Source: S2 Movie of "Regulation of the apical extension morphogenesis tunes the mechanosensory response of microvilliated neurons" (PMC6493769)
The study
The authors examine how zebrafish spinal neurons that contact the cerebrospinal fluid (CSF-cNs) build their microvilli-bearing apical extension, and what it does in sensing. Espin is an actin-bundling protein; icm26 is a 5-bp deletion in the espin gene.

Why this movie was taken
It is a functional test in 120-hpf (5-day-old) paralysed larvae whose tail is bent by a glass probe. Left: wild type (+/+); right: espin mutant (icm26/icm26). Top: TagRFP in CSF-cNs, a reference for correcting motion. Middle: GCaMP5G in the same cells, brighter when calcium rises. Both are shown in false colour (blue low, red high). Bottom: deltaR/R, the GCaMP/TagRFP ratio over time, one coloured trace per region of interest (cell bodies). Two-photon recording at 5 Hz; time axis 0-14 s. By the methods, the probe moves after 10 baseline frames (about 2 s), and the 3 frames after it are removed from traces. How traces are drawn during playback is not stated. No scale bar.

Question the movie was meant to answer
How does calcium in CSF-cNs behave around a passive tail bend, and does it differ between wild-type and espin mutant larvae?

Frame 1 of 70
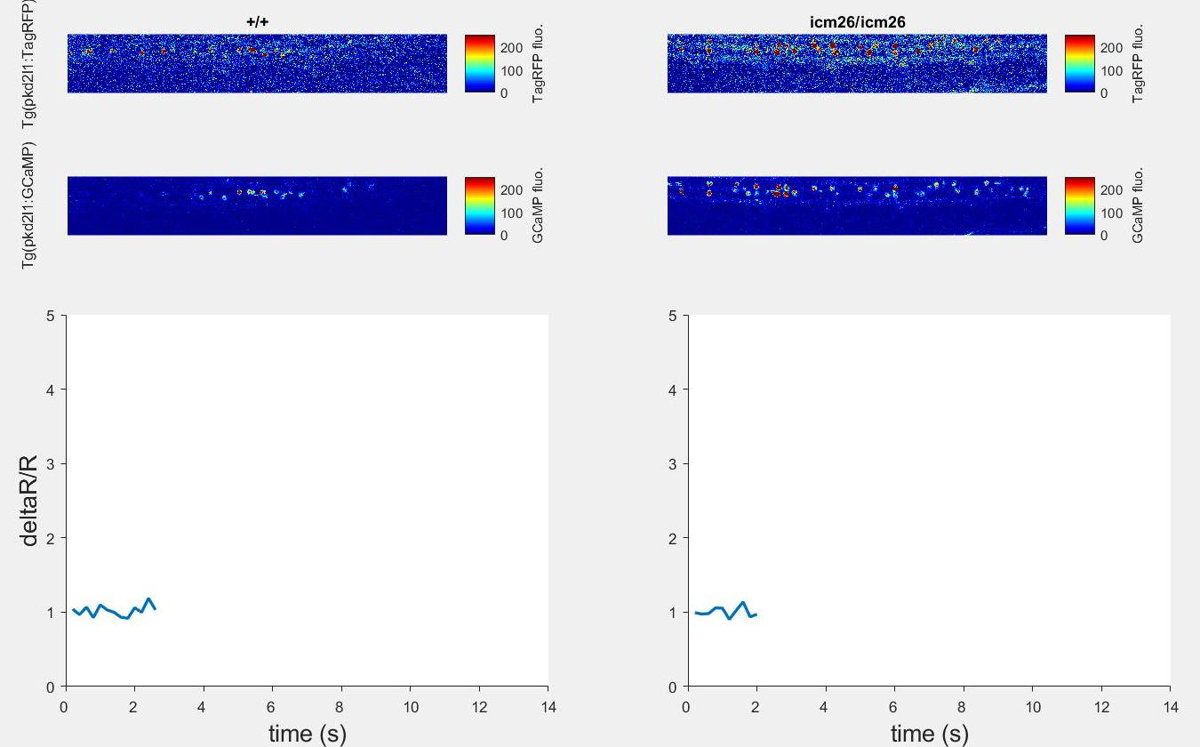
CSF-contacting neurons line the central canal of the spinal cord, and each pushes an apical extension bearing microvilli into the cerebrospinal fluid. From other work, these GABAergic cells sense spinal curvature through a mechanism that needs the channel Pkd2l1 (PMC4786674), whose promoter drives both reporters here. Bending is thought to strain or deflect the apical extension, open channels and depolarise the cell; calcium then rises, and the cell acts on motor circuits. Espin bundles actin, so its loss should compromise the microvilli. The bend tests whether sensing suffers too. Because the larvae are paralysed, the probe supplies the deformation and muscle contraction does not.

For now the sampled neurons appear to be at rest in both genotypes. TagRFP and GCaMP mark rows of cell bodies along the cord, so espin mutants still have CSF-cNs that express the sensor. The single trace drawn per larva already runs to 2.0 s (mutant) or 2.6 s (wild type), so it previews one cell rather than reporting this instant; it stays near 1 within about 0.2, probably mostly measurement noise. More somata are bright in GCaMP in the mutant, but TagRFP is brighter there too, and the GCaMP/TagRFP balance is similar in the two larvae. Expression, focal plane or which cells the plane crosses explain this better than higher resting calcium.

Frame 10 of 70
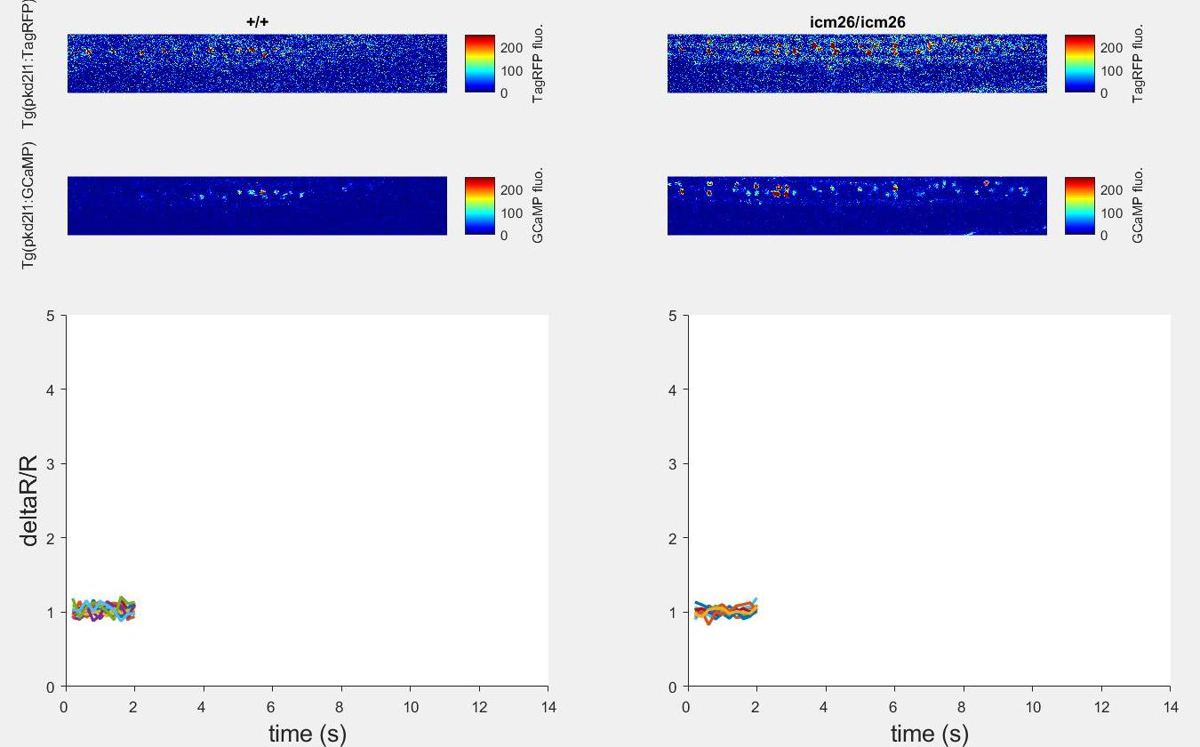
CSF-contacting neurons of both genotypes stay at rest through the whole baseline, as expected while the probe has not yet bent the tail. The ratio is now drawn for many cell bodies up to 2 s, and all stay within about 0.8 to 1.2, with no lasting rise and no shared deflection. A few somata look dimmer or brighter in GCaMP than at the start, but no trace departs from baseline to match, so this is probably noise or slight movement.

From other work, a single Pkd2l1 channel opening can depolarise these small, high-resistance cells enough to make them spike (PMC6143598). Such brief events could escape GCaMP5G sampled at 5 Hz, so a flat ratio rules out large calcium transients but not all channel activity. The mutant cells therefore show no obvious difference in calcium stability before the stimulus.

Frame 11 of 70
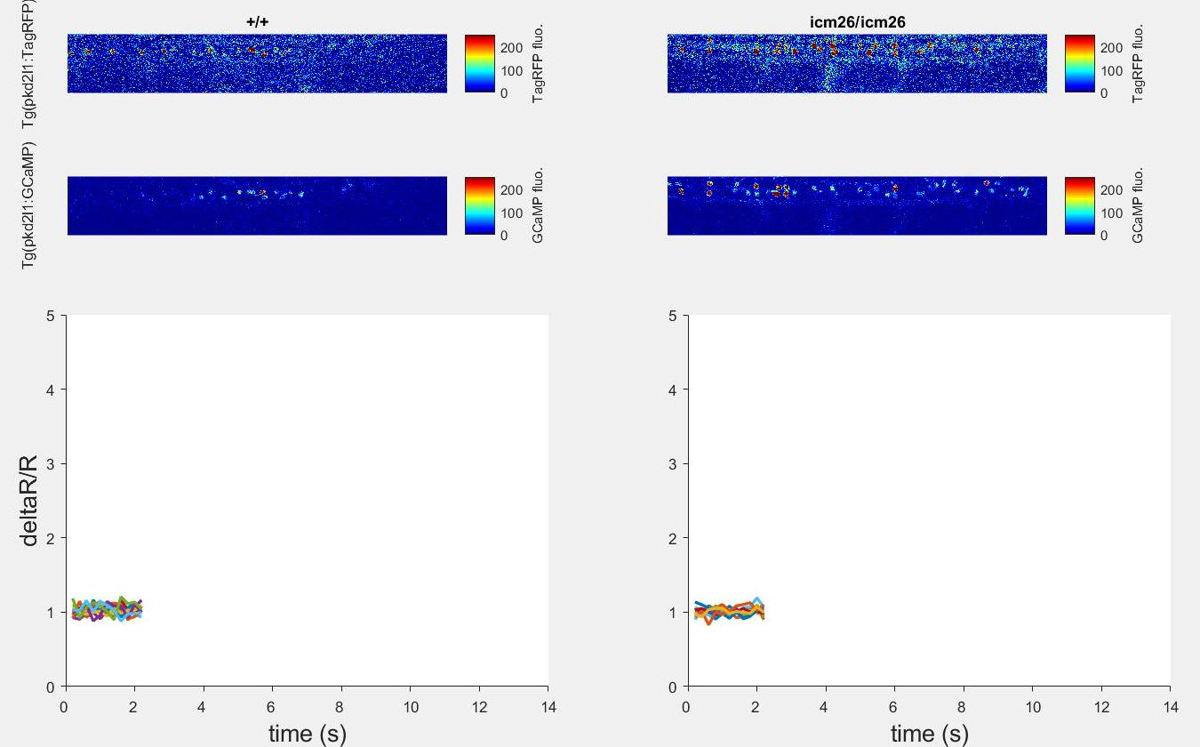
CSF-contacting neurons in both genotypes still show no calcium response at 2.2 s, when the bend is due. Every ratio stays within about 0.8 to 1.2, and the mutant's bright somata hold their positions and much of their relative GCaMP brightness. The small brightening of a few wild-type somata has no matching rise in ratio, so it is probably not calcium.

The tissue around the neurons does change. Faint bands across the trunk beside the cord appear in both TagRFP and GCaMP, most clearly in the mutant. A signal shared by both channels points to tissue entering the focal plane, perhaps somite boundaries, rather than neuronal activity. It may mark the tail beginning to shift or tilt, but no bend is visible. With only one new sample, and GCaMP5G reporting with a lag, this cannot yet separate failed sensing from a response that has not begun.

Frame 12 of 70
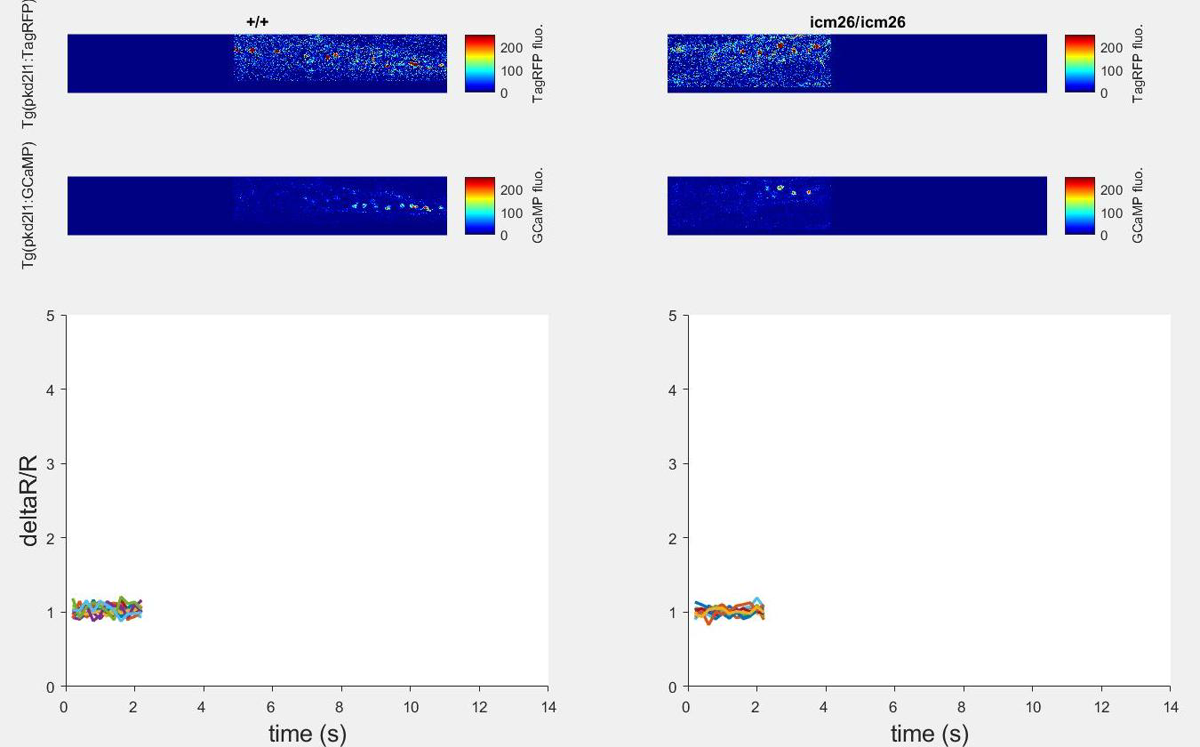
The probe is now bending the tail, and the CSF-contacting neurons move with the cord in both genotypes. Motion correction has slid each image far along the trunk and left the other half blank, but the pattern of wild-type somata is intact. Once that slide is allowed for, the cells have hardly moved along the cord; they are pushed sideways, by roughly 1.5 soma widths at one end of the visible stretch and about 4 around the middle of the row. That gradient means the cord is tilted or curved, not just carried along. The visible mutant cells are displaced by only about 1.5 soma widths, with little gradient, but they lie in the opposite half of the field, so unequal bending is possible and cannot be settled here.

Most wild-type somata that can be matched are no brighter in GCaMP than before the push, so in these cells calcium has not yet visibly risen; channels may already be opening, since the sensor lags. In the mutant, the brightest cluster has been cut out of view by the slide, so the few somata left do not mean low calcium. Both sets of traces still end at 2.2 s, because the samples around the probe movement are removed.

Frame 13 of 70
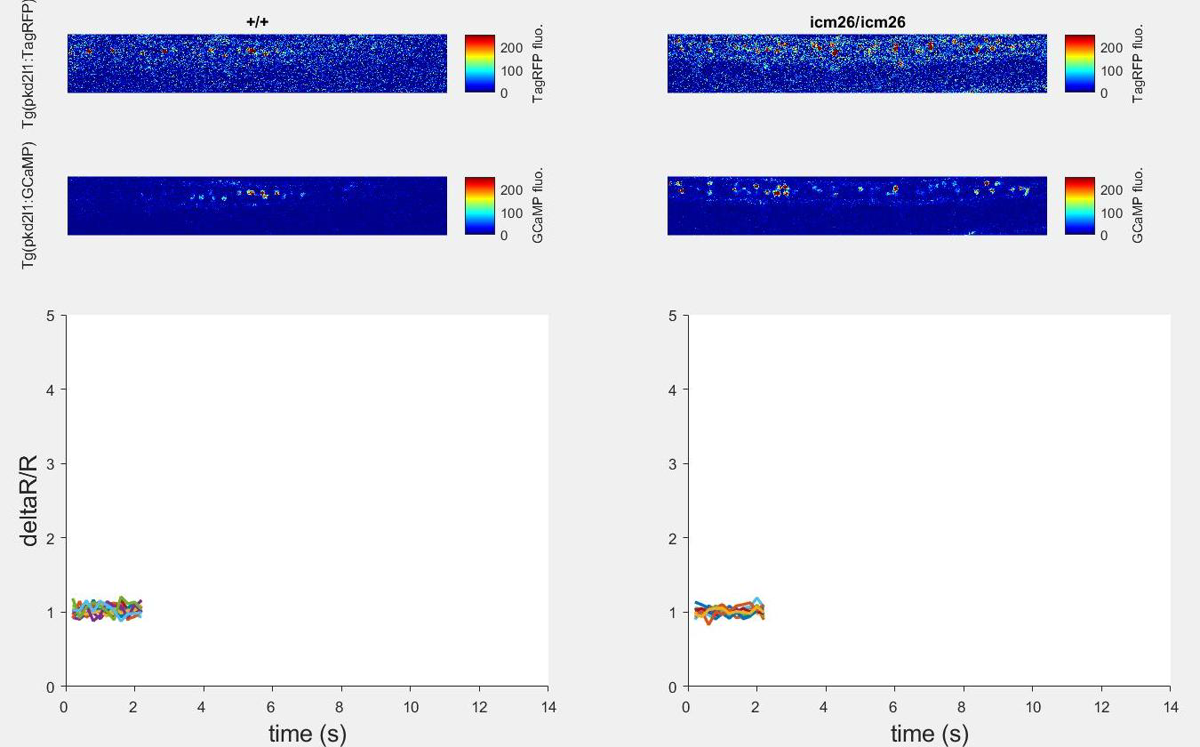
Wild-type CSF-contacting neurons have already responded: between the previous sample and this one, at 2.6 s, several somata in the central stretch of the row become about 1.5 to 2.6 times brighter in GCaMP while TagRFP in the same cells does not rise. Calcium therefore climbs within about 0.2 to 0.4 s of the push, although the ratio traces still stop at 2.2 s. Somata farther along on either side do not brighten, which fits other work in which passive bending activates cells locally, near the probe (PMC4786674).

Fine puncta flanking the central somata brighten too, about twofold on one side of the row and less on the other. They are probably CSF-cN axons and boutons, since these cells send ipsilateral ascending axons (PMC5428266), and would mean that calcium signals reach the output end of the cells, perhaps through spikes.

In the mutant, somata are visible along the whole row again but on average no brighter than before the bend, and several are still dimmer in both channels, probably slightly out of focus. The row is back in its original place in both larvae, with no blank margin left by motion correction, so the cord probably sprang back after a brief push; a small residual bend cannot be excluded.

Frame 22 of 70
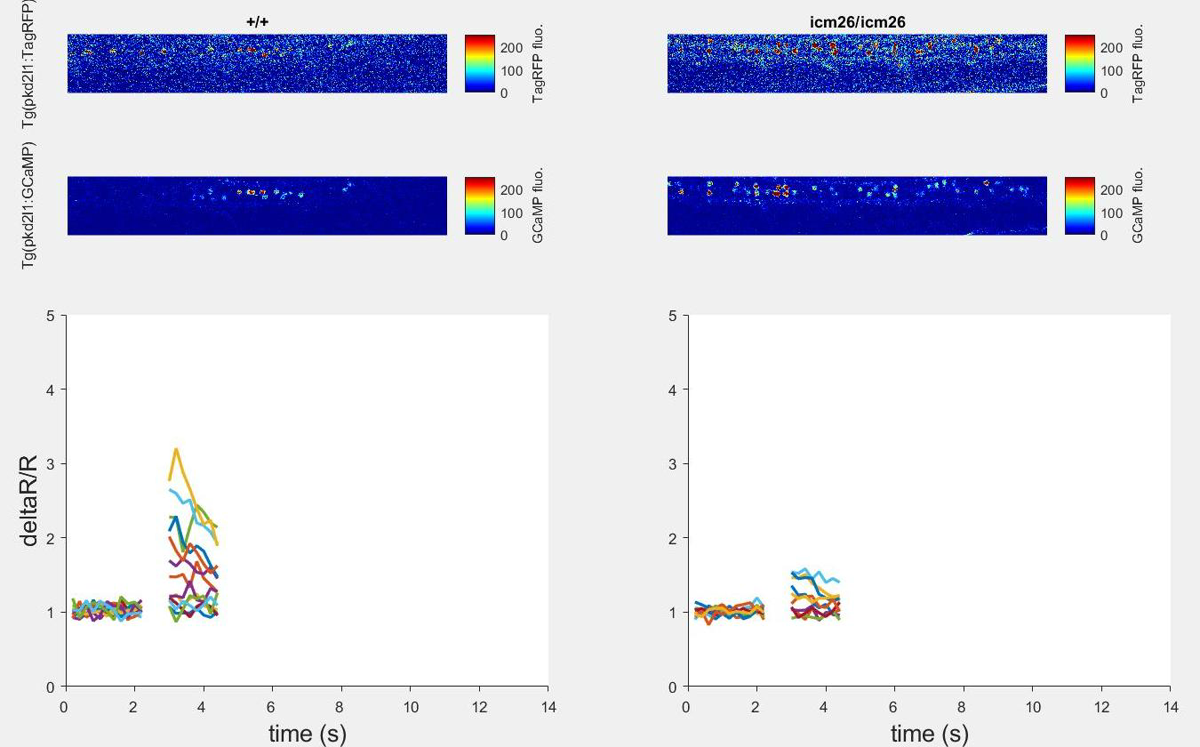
CSF-contacting neurons respond to the bend in both genotypes, but much more weakly in the espin mutant. When the traces resume at 3.0 s, about seven wild-type cells are at 1.5 or more, the strongest peaking at about 3.2 times baseline, while others stay near 1. Three mutant cells reach only about 1.5 to 1.6, and most stay near baseline. The rises far exceed baseline noise, and in wild type they continue the GCaMP brightening already seen at 2.6 s, so the traces join the response near its top.

By 4.4 s most raised wild-type cells have fallen, the strongest to about 1.9, and the flanking puncta fade over the same seconds. This fits a transient calcium influx being cleared, blurred by GCaMP5G's decay of about 1.2 s in these cells (PMC4786674). One cell dips from 2.3 to about 1.85 and is back at 2.4 within 0.4 s, perhaps from noise, residual movement or renewed spiking. Non-responders may lie where the bend loads them little; in earlier work, responses to the same stimulus fell with distance from the probe and were largest in dorsal cells on the stimulated side (PMC4786674).

Without espin, poorly bundled microvilli probably couple bending less effectively to Pkd2l1-dependent entry. A weaker bend, or a plane that samples other cells, could also contribute; this is one larva each.

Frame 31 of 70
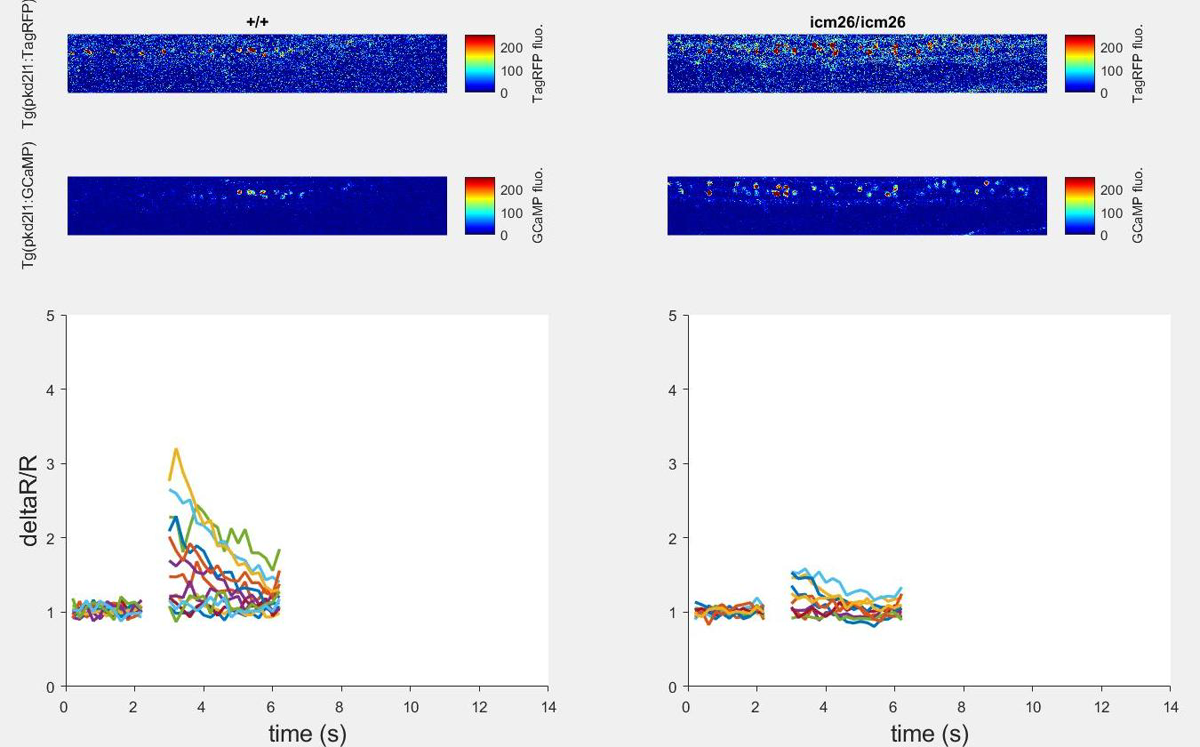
The CSF-contacting neurons are recovering in both genotypes, so the bend evoked a transient calcium rise, not a lasting one. The strongest wild-type cell loses half its rise within about a second of its peak and is near 1.3 by 6.2 s; the central GCaMP cluster also dims. That is not much slower than GCaMP5G's own decay in these cells (time constant about 1.2 s, PMC4786674), so calcium entry probably fell soon after the bend. Because the row was already back in place at 2.6 s, the likeliest reason is that the load was removed, rather than that sensing adapted under a held bend. One cell falls more slowly, with repeated small bumps near 2, perhaps from renewed channel opening or spiking.

Most mutant cells lie between about 0.85 and 1.2, and the highest falls from about 1.4 to 1.2, yet many somata remain bright in GCaMP. This supports reading that brightness as expression or resting signal, not response. No large delayed response has appeared, which argues against espin loss merely slowing sensing.

Several traces tick upward at about 6.2 s in both larvae; one sample cannot separate new calcium entry from movement.

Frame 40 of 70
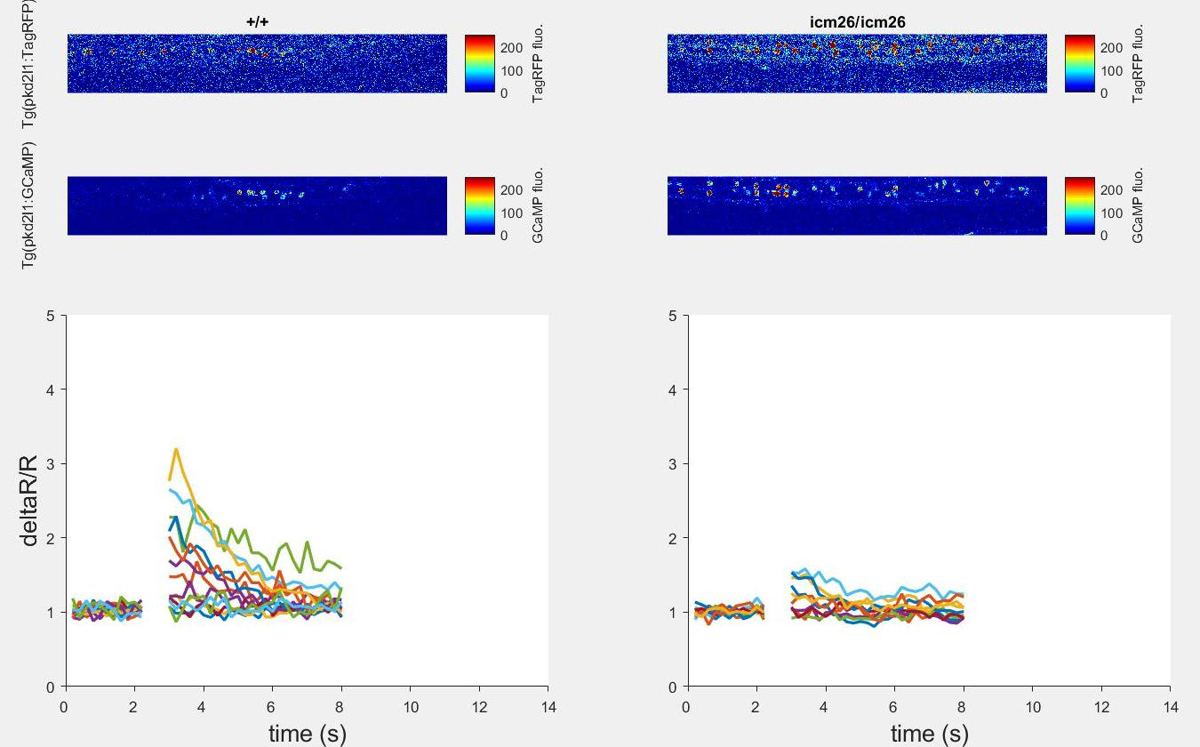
CSF-contacting neurons in wild type have passed from fast recovery into a slow tail, so most of the calcium evoked by the bend is gone. By 8.0 s the strongest responder is down to about 1.1 to 1.2 and most cells lie near baseline, but one stays near 1.6. That cell probably clears calcium slowly or keeps some channels open, although a lasting shift in focus could also offset its ratio.

Its bumps now look less like spiking: at 7.0 s it jumps to about 1.95 and loses the whole rise in a sample or two, faster than GCaMP5G usually decays. Noise in a dim TagRFP reference or residual movement is likelier. The upticks at 6.2 s likewise grew into no shared response.

Most mutant cells drift between about 0.85 and 1.25. The highest climbs from about 1.2 to 1.37 at 7.0 s and then slips back to about 1.25; spread over several samples, this could be a small late calcium rise in one cell, but it is no larger than the baseline scatter and slow drift is as likely. Loss of espin therefore still looks like a smaller response, not a delayed one.

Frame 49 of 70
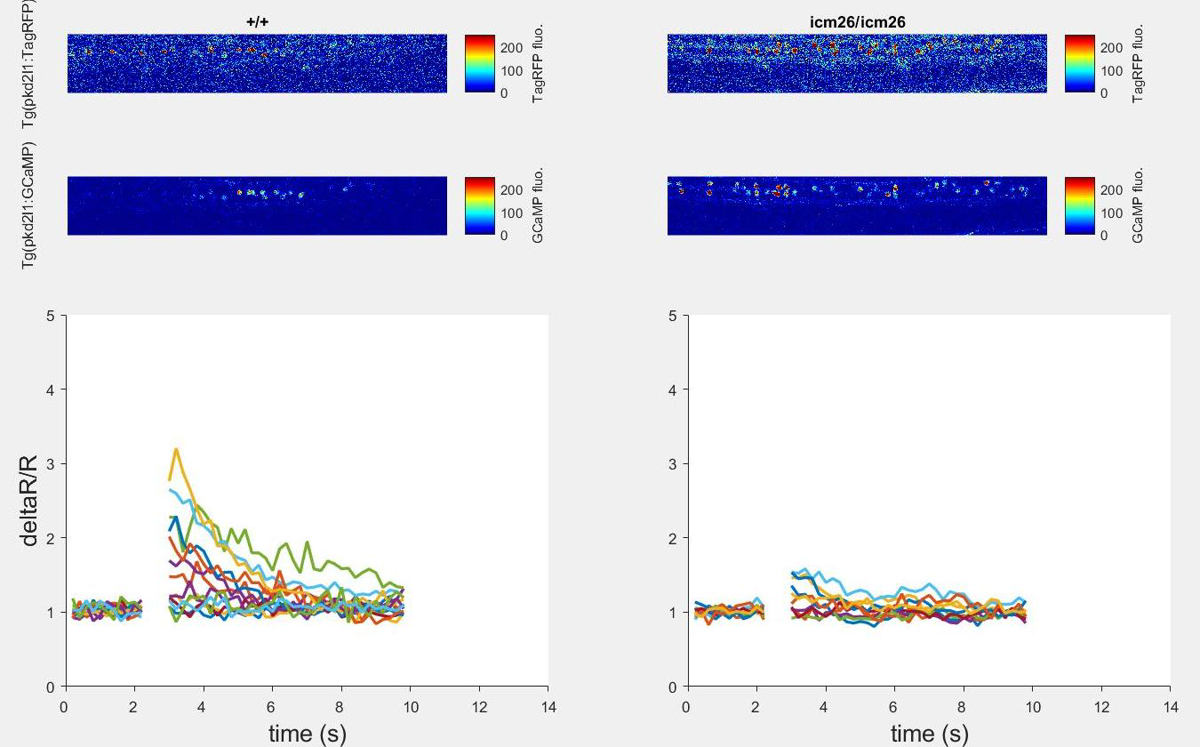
The last wild-type CSF-contacting neurons to recover are now clearing their calcium, and the bend response is almost over in both larvae. The slowest cell falls from about 1.6 at 8.0 s to about 1.3 at 9.8 s, mostly in small steps and without the earlier large bumps. This steady decline fits slow extrusion or buffering, or dwindling channel activity, and makes the lasting focus shift suggested earlier a less likely explanation for most of its elevation. One other cell remains near 1.3, while most of the rest scatter between about 0.85 and 1.2, close to baseline noise.

Mutant cells have converged to about 0.85 to 1.2, with their highest trace drifting down as well. Many of their somata still shine in GCaMP, so that brightness persists without a raised ratio. Neither larva shows a second shared transient: no new bout of bend-driven calcium entry is detectable, and the genotypes now differ little because the wild-type signal has decayed.

